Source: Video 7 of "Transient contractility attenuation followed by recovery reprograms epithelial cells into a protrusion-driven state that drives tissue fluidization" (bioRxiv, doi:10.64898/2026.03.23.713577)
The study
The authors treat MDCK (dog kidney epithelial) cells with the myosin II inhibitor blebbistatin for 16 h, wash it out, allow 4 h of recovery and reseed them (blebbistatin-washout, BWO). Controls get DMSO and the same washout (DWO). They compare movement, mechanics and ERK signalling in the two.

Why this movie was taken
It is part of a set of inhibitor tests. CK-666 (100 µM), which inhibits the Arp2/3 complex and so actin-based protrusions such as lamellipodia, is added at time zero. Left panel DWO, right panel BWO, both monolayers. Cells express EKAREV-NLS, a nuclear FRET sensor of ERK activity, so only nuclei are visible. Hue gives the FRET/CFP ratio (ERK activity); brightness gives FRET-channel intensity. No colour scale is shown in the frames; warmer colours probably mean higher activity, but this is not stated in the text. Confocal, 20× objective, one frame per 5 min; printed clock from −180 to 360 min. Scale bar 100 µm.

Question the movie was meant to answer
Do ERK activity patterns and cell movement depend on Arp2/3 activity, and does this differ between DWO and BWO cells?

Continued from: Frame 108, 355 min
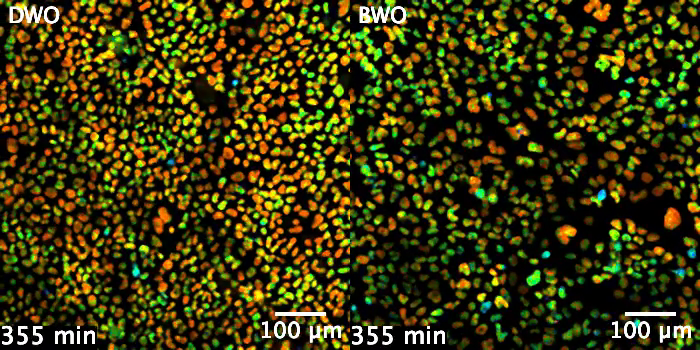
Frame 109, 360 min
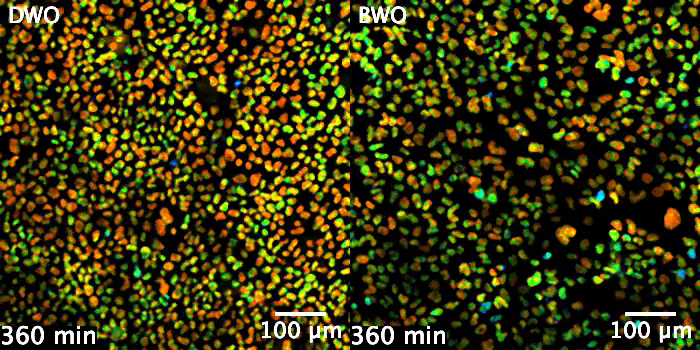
Little changes in this last 5 min, so six hours into CK-666 both sheets still carry patchy ERK activity. DWO's right-centre cells remain a mosaic of probably high and lower ratios, with the patchy switch-off neither completing nor reversing, while the elongated nuclei stay high. In BWO, the outsized nuclei also stay high, amid mixed, mostly lower-ratio neighbours. A diffuse DWO body in the upper left shifts to a higher ratio, but so dim a signal makes a one-frame change unreliable.

Across the movie, CK-666 did not abolish ERK activation in either sheet: both passed pulses from cell to cell afterwards, and in both the cells flowed against them. If inhibition was complete, Arp2/3-driven protrusion is not required for such waves. What differed was persistence: DWO's waves and flow returned, whereas BWO made one broad pulse and one burst of flow, then settled into a nearly fixed pattern around widening gaps. Both sheets slowed by about half or more within 15 min. With one field per condition and no vehicle-only control, cause stays tentative.

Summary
In MDCK sheets, ERK switches on and off through feedback, is relayed between cells by EGFR ligands (PMC8548211), and travels as waves that cells migrate against (PMC7892579). Before CK-666, DWO flowed together toward the lower right at 0.5-0.7 µm/min with high, slowly falling ERK; its patches mostly rode with the cells. BWO cells moved 0.2-0.3 µm/min without common direction and exchanged low- and high-ERK territories. This is not shared stage drift: only DWO shows it.

After addition, BWO surged at 5 min, then fell to a trough at 40-50 min; DWO dipped at 10-15 min. In BWO, pulses ran rightward at 3-4 µm/min (25-130 min), and ERK rose broadly at 120-160 min. From about 95 min the sheet flowed left and downward, peaking near 0.5 µm/min at 155-200 min. It then slowed, its ERK pattern became nearly fixed, and its right-hand gap grew from about 2,500 to 15,000 µm². In DWO, waves ran leftward and often upward at 3-4 µm/min (about 120-310 min), against a flow that recovered to 0.65 µm/min by the end.

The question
Partly answered. ERK activation and cell-to-cell spread persist under CK-666 in both sheets, so neither visibly requires Arp2/3 if inhibition was complete. Their pattern does change: BWO loses its patchy turnover after 200 min (30-min pattern correlation 0.75-0.8, against about 0.4-0.6 before), while DWO stays dynamic (0.2-0.5).

Movement falls within 15 min in both: median speed drops from about 0.7 to 0.28 µm/min in DWO and from 0.3 to 0.16 in BWO. BWO rebounds by 135 min but only transiently; DWO stays slow until about 200 min, then recovers. So protrusion probably contributes to movement in both, and this field does not show a BWO-only effect. There is one field per condition and no vehicle-only control. Companion receptor-inhibitor movies show no surge at addition and a cooler ratio after the inhibitors, which supports warmer meaning higher ERK.

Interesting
1. BWO thins from about 640 to 480 nuclei while DWO rises from 580 to 730. BWO's flow diverges by 4-8% an hour between 80 and 240 min, and DWO's converges by 2-3%, so outflow explains much of the later thinning; cell loss probably adds to it. Confidence is high for the thinning and divergence. A membrane marker with death counts, with and without CK-666, would separate them.

2. Waves and flow oppose each other in both sheets although their directions differ. This suggests the mechanochemical coupling survives without branched actin, perhaps through contractility. Confidence is good for direction, low for cause. Brief myosin or EGFR inhibition during the waves, with traction force, would test it.

3. Outsized BWO nuclei often stay high while neighbours fall (about 205-360 min), although they pulsed earlier. Probable polyploid cells may spread more, bear more tension or deactivate ERK more slowly. Confidence is moderate for the pattern, low for the cause. DNA content, cell area and traction could be compared with single-cell ERK traces.

